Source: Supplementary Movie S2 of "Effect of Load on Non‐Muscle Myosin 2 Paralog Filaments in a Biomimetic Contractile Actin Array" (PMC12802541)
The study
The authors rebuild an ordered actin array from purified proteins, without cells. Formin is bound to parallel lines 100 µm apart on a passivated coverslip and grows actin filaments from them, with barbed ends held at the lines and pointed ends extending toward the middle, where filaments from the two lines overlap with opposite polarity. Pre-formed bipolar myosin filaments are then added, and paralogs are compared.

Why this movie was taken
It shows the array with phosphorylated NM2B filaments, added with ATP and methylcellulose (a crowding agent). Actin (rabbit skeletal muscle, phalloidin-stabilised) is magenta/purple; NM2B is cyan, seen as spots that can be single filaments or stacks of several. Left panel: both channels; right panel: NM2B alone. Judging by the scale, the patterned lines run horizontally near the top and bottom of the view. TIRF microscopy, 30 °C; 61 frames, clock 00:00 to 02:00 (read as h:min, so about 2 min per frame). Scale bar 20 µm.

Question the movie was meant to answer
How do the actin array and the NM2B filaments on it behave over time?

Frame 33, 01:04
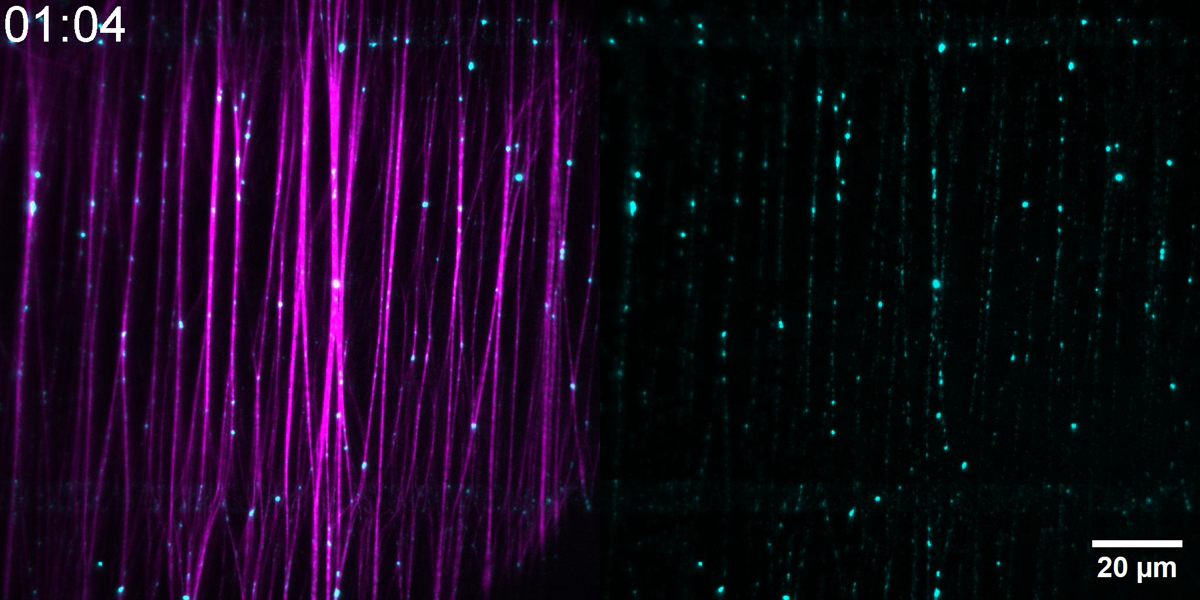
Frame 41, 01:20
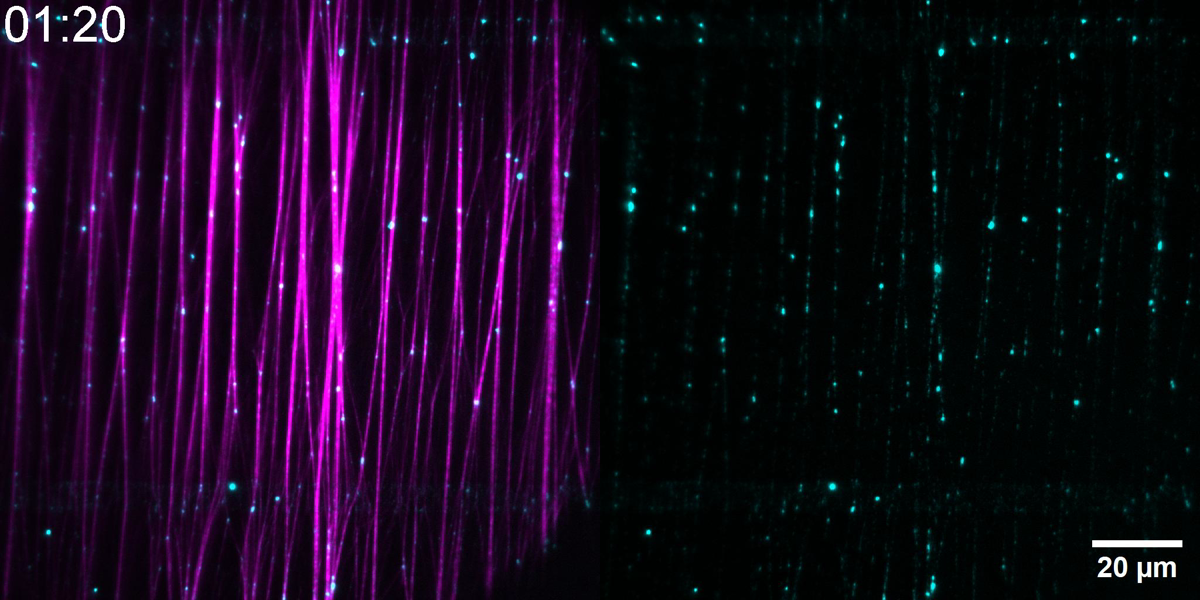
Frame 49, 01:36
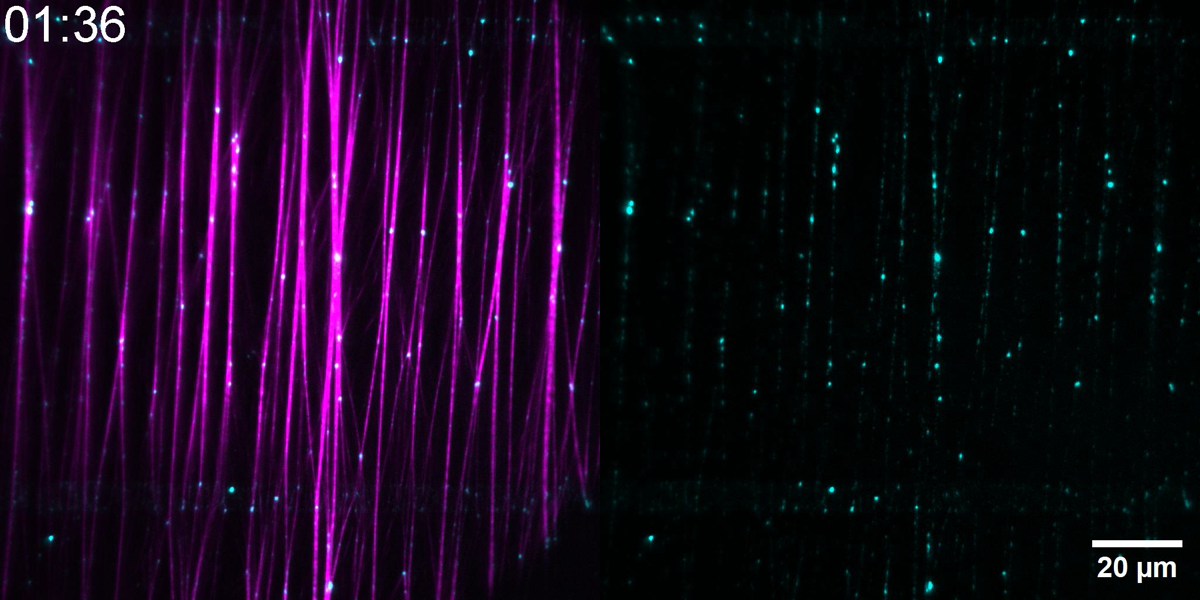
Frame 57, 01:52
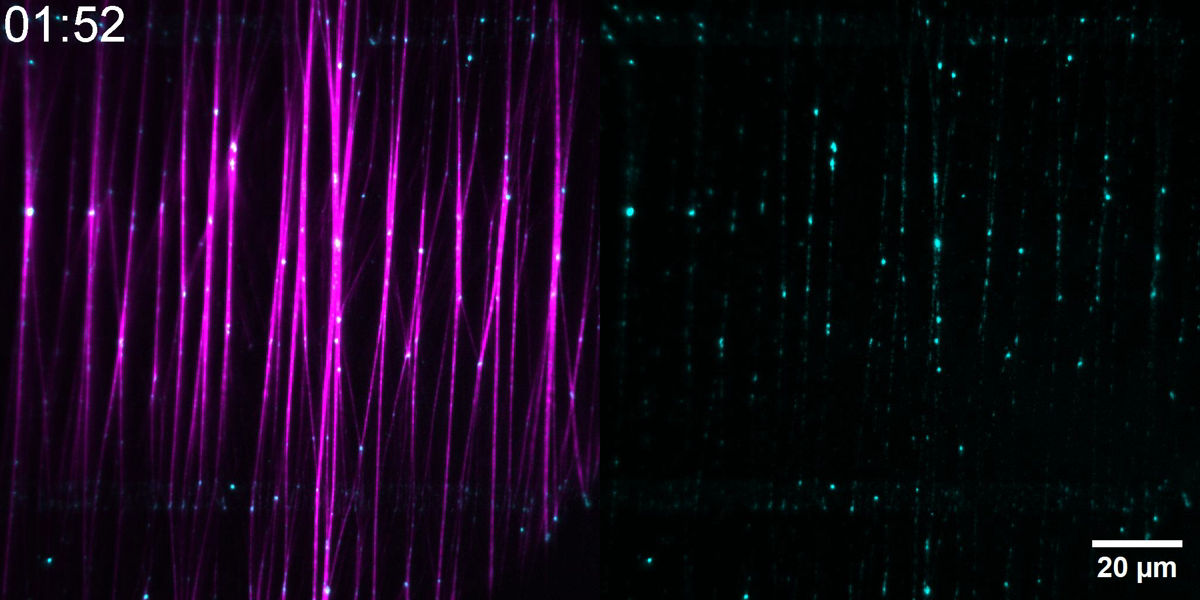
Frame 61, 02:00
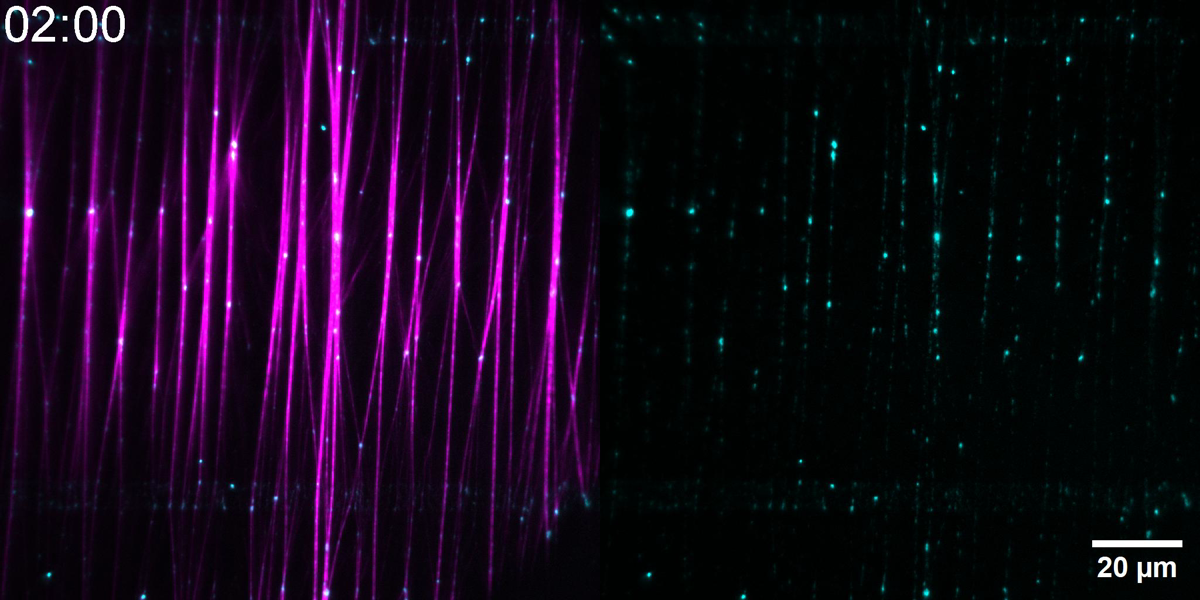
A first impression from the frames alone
One bundle speeds up as its lower actin tail fades, as if an anchor had been released. Seen: the lowest NM2B cluster moves about 5-6 µm per 16 min up to 01:36, then about 12 µm in the next 16 min and about 6 µm in the last 8 min, so its speed roughly doubles. Over the same period the bright actin below it retreats and leaves only a faint tail, and the pair merges. Neighbouring bundles do not speed up in the same way. Inference: the bundle has probably lost or severed much of its formin-held end, so the motors pull against less resistance. If so, anchors resist the contraction and fail one bundle at a time. An alternative is that the cluster reached a stretch with more filaments of favourable polarity.

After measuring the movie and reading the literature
One bundle's late surge joins a field-wide surge
One contracting actin–myosin bundle really does surge late in the movie as the actin holding its lower end thins, but 10 of 11 other measured bundles also speed up in the same frames, so one anchor letting go in that bundle alone does not account for it; the cause is untested.

NM2B filaments here pull actin from two opposite lines into tight bundles. The first reader saw one bundle, left of centre, speed up late while its lower actin faded, and proposed that an anchor had let go. What cannot be tested comes first: there is no anchor label, flow tracer, logged frame time or second NM2B movie, so the cause stays open.

The motion is real. The lowest cluster covers 10.8 µm in the 32 min to 01:36, 11.6 µm in the next 16 min and 6.1 µm in the last 8. Its speed creeps from about 0.25 to 0.45 µm/min, reaches 1.0-1.1 at frames 54-57, then falls to 0.34. Actin in its lower tail falls 45% by frame 49 and to about a fifth by the end. Stuck spots, printed clock and brightness rule out stage shift and focus jump.

The claim that neighbours do not speed up fails. Upward speed rises in 10 of 11 other bundles, at least twofold in 5. By cluster, 29 of 35 upward movers outside the target gain more than 20% and 5 exceed the target's own ratio. The target is the fastest in absolute terms. Against a purely one-sided event, 9 of 15 downward clusters also gain more than 20%, though the downward median barely changes. Extra upward displacement grows toward the lower line, with wide spread.

Does tail loss drive it? Over 12 bundles the gain goes with tail loss during the burst (rho -0.71; -0.62 without the target) but not significantly with earlier loss. This is post hoc. Bundle x304 lost more tail earlier without speeding up before the burst; x336 sped up with its tail kept; and the target slows again when its tail is thinnest. The target tail thins but stays continuous. Thinning may be a result of compaction rather than release.

I favour one-sided telescopic contraction with falling resistance below (about 40%), its field-wide trigger unknown. Flow or uneven frame timing is a close rival (about 30%); the spread of ratios argues against a pure clock error without excluding it. Private anchor failure (about 15%) could explain the slow rise before the burst but is not shown.

The source reports shortening, NM2B severing and retraction at 6.3 nm/s after laser cuts, but not this surge in the parts I examined; Figs S1 and S4-S9 were read only as legends. Boundary-steered contraction and nicking in tethered bundles are known elsewhere. The deciding test is replicate arrays with logged times, tracer beads and labelled anchors.

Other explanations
1) Field-wide outside cause, either chamber flow, temperature, or uneven real frame intervals: about 30%. For: common onset and end, 29 of 35 upward and 9 of 15 downward clusters faster. Against a pure clock error: it would give one common ratio, but ratios run from below 0 to 4.2 and the downward median is flat; noise in slow tracks makes this argument moderate, not decisive. Stuck spots exclude stage shift, not flow. 2) Anchor release or severing private to this bundle: about 15%. For: largest absolute speed, strongest tail loss in the burst (to 0.42), and a slow rise at f44-51 before the field surge. Against: shared timing, no visible break, and x304, whose tail fell more (to 0.41 against 0.54 by f51-53), did not speed up before the burst. 3) Tail thinning is only a result of compaction carrying actin upward, with another trigger: about 10%; the order of cause is not resolved. 4) More favourable polarity, or pull between the merging pair: under 5%; the gap shrinks smoothly and a cluster about 100 px higher speeds up too. 5) Focus, bleaching or lift out of the TIRF field: under 5% for motion, but part of the tail fade is field-wide (row mean 38.8 to 29.6, f45-61).

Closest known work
Nearest opened: PMC12802541, the source: same experiment, with shortening, severing and laser-cut retraction reported. Left as new: only the timing, a late brief speed-up in 11 of 12 measured bundles including the target. PMC5067607 (passages read): boundaries steer contraction of light-activated gels, boundary speed scales with contractile units in series, ruptures redefine boundaries; no anchored NM2B bundles and no late burst in what was read. PMC7846802 (passages read): NMMII nicks single filaments in tethered bundles rather than rupturing them, which resembles thinning without a break; VASP networks on a lipid bilayer. PMC5007339 (abstract only): cooperative, telescopic contraction of disordered networks.

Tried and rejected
Stage drift, printed clock and focus jump: do not explain the motion, though real acquisition times are unknown. Severed tail: not seen. Target-only speed-up: rejected, 10 of 11 other bundles speed up. Early tail loss as predictor: not significant. A strictly one-directional surge: not kept, because 9 of 15 downward clusters also gain more than 20%. S3 retraction tracking: script error, not rerun.

